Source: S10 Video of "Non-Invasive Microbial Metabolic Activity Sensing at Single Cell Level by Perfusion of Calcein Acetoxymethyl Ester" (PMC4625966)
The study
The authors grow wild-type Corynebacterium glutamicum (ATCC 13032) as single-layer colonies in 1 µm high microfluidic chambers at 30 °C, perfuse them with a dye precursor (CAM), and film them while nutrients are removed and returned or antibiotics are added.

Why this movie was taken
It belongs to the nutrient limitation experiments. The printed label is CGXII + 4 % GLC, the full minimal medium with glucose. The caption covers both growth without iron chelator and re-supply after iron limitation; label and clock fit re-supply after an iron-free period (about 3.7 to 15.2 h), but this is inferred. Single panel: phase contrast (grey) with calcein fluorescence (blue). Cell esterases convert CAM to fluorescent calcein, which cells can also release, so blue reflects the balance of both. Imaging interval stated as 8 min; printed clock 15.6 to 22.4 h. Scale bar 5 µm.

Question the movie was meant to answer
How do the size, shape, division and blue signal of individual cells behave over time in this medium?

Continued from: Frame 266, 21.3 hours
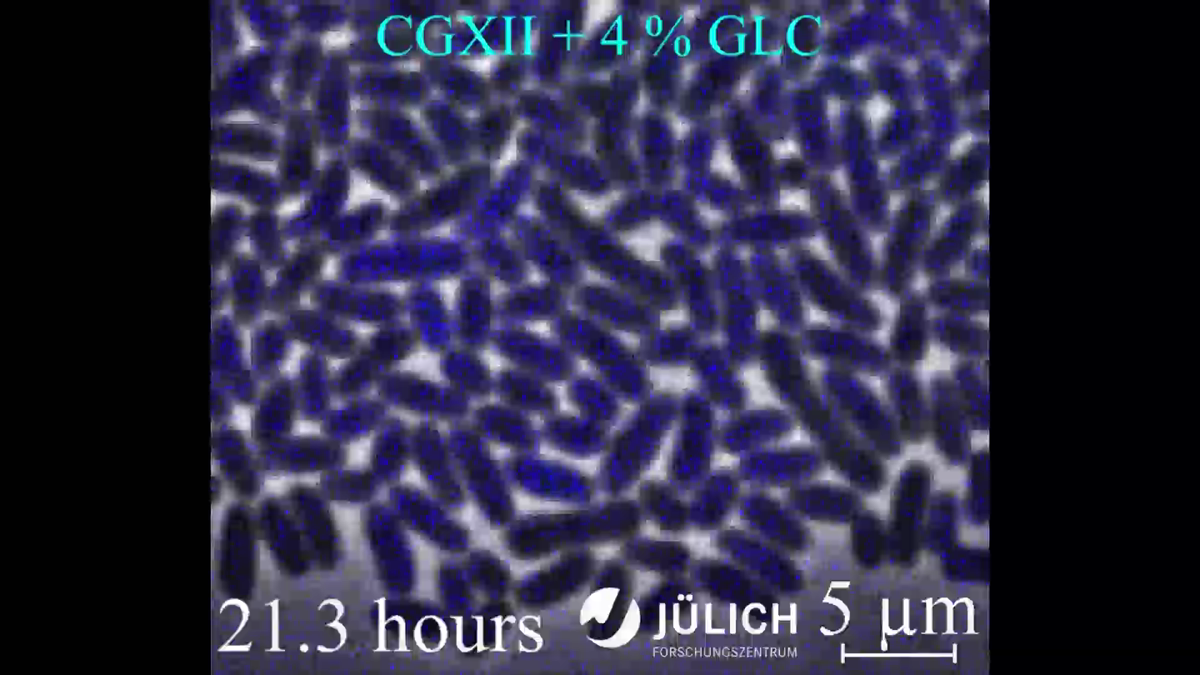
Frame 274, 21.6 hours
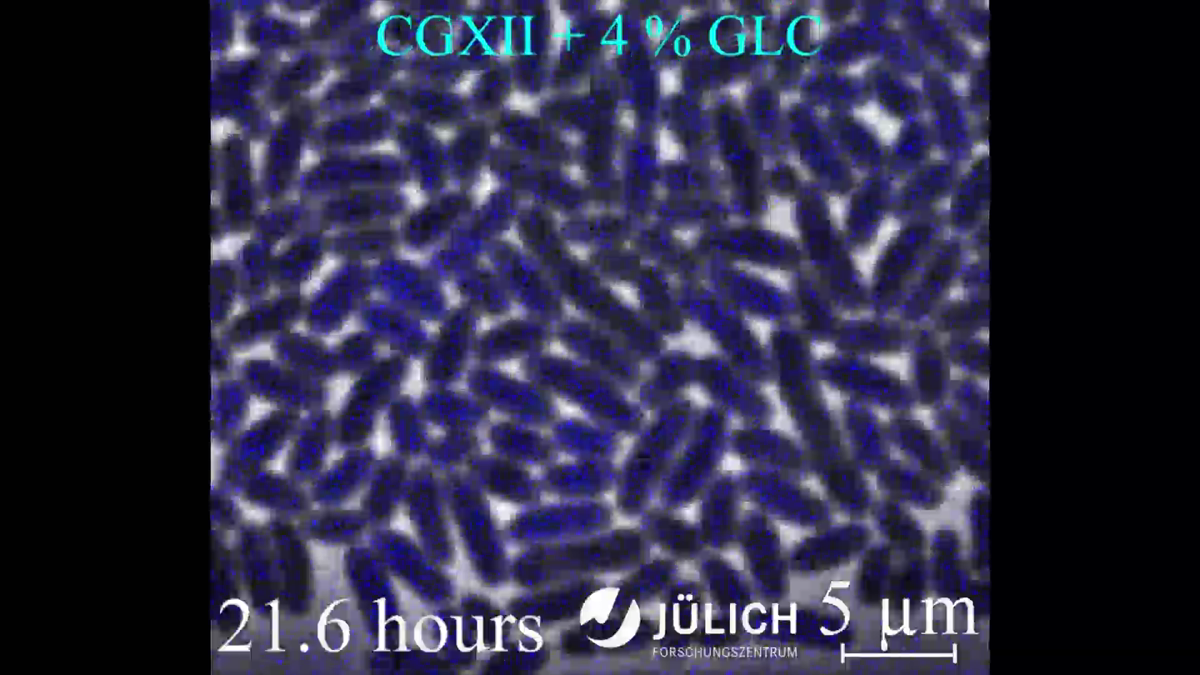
The colony keeps growing and dividing, and the brightest interior rod now completes a full cycle. Between 21.3 and 21.4 h this rod, about 5.5 µm long, snaps into two angled daughters, directly confirming that abundant calcein does not prevent separation. It can be followed back to the bright interior rod that snapped at 19.6 h, when it was born at roughly 3 µm. It therefore nearly doubled its length in about 1.8 h before dividing, which matches the colony's own pace and is a normal cycle. Both daughters inherit about their mother's signal and remain among the brighter cells, so its slow dimming fits a gradual imbalance between conversion and loss better than sudden emptying at division.

In the same step, a dimmer rod nearer the edge breaks into two short cells, which enclose a small gap with their neighbour. By 21.6 h at least one straight rod of about 4.5 µm also appears to split, its daughters still nearly in line. A bright cell behind the central edge turns and lengthens, although its blurred ends make any growth rate unreliable. Growth and snapping probably shove that margin about 1–2 µm outward, while dwindling calcein differences may partly reflect lower image contrast.

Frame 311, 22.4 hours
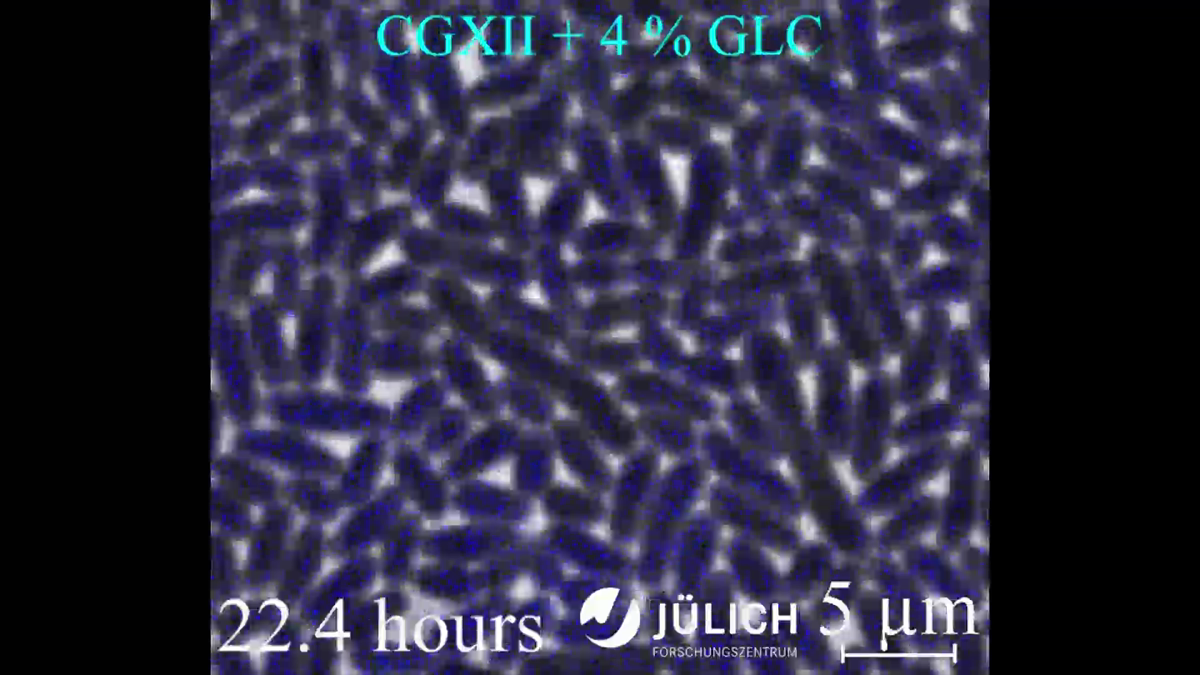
The growing cells now fill the view, and calcein settles at a lower, more uniform level. New wall and repeated snapping probably push the colony edge out of the field, leaving small gaps between cells. Between 21.7 and 21.8 h a rod of about 4.5 µm near the former edge appears to snap into a hooked pair, which crowding then rearranges.

The brightest rod's two daughters, tracked fairly confidently, rotate side by side, and the one measured lengthens from about 3.2 to 4.7 µm without clearly dividing. This implies doubling in roughly 1.7 h, in line with the whole colony, so recovery now looks complete by this measure. They fade to only slightly above their neighbours. Growth alone would remove about a third of unreplaced calcein, so dilution with weaker conversion or continuing export could suffice, though image contrast also falls.

The darkest bodies form straight rows 8–10 µm long. One of these has looked like a single outline since about 20.4 h, growing from about 6 to 10 µm with no visible snap. It may be a filament that elongates without separating, or several cells held in line by neighbours. Either way, low calcein accompanies growth here.

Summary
*Corynebacterium glutamicum* elongates at its poles, builds a septum and snaps into hinged daughters. Calcein accumulates where esterase conversion of CAM exceeds export, leakage and dilution. The wider recording of this colony shows iron-free medium from about 3.7 to 15.2 h, with growth almost stopped at the end. At 15.6 h the colony consists of short, unevenly labelled rods. Calcein rises colony-wide at 15.7 h, then falls quickly in some edge cells but over about 2 h in the colony as a whole. Snapping begins by 16.2–16.4 h and clear elongation follows by 17.4 h, so growth has resumed after iron was returned.

Growth then speeds up gradually. The colony's area doubles in about 3 h around 18.2 h, 2.1 h by 19.9 h and 1.7 h by 21 h, compared with roughly 2.2 h before starvation. Division follows at about the rate that growth requires. By 19.3 h one rod is nearly 7 µm, while many later cells divide at 3.5–5.5 µm. New wall and snapping probably drive the margin outward until cells fill the view by 22.4 h, when calcein is low and nearly uniform.

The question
The movie answers this largely. Cells first lengthen (15.6 to 18.4 h), then divide often, while shape stays rod-like with V-snapping (19.7 and 20.5 h). Calcein falls cell by cell from bright and uneven to low and more uniform (15.6, 18.4, 22.4 h). Bright and dark cells both grow and divide, and daughters keep about their mother's signal. One very dark edge rod hardly grows and does not divide from 19.1 to 21.3 h, so calcein level is not a simple readout of growth.

It cannot separate export from reduced conversion, dilution or iron quenching. Bleaching is unlikely to be the main cause, because starved cells held their calcein for hours under the same imaging, but declining contrast may exaggerate the late fall. There is no iron-starved colony left without resupply for comparison.

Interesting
1. Calcein jumps whenever the medium is switched, both into iron-free medium at 3.7 h and back to full medium, and in separate colonies. Fresh CAM arriving could explain it. I am confident of the jump, less of the cause. Switching between two bottles of identical medium, with old or fresh CAM, would test it.

2. Single cells lose calcein within about 12–25 minutes at different times, and sisters diverge by 18.4 h. Each cell may switch on export separately. I am moderately confident of the asynchrony, less of the cause. Washing CAM from preloaded cells, with transporter mutants and an iron-insensitive dye, would test it.

3. Recovery differs between cells. One bright rod follows a normal cycle, about 3 to 5.5 µm in about 1.8 h; an edge cell divides only 0.9 h after birth without doubling; a dark rod stalls near 5.5–5.9 µm; and another dark body reaches about 10 µm without a visible snap. Growth and separation may recover separately. My confidence is moderate, because lineages are few. Labelled FtsZ, a DNA stain and full lineage tracking would show where each cell is held.

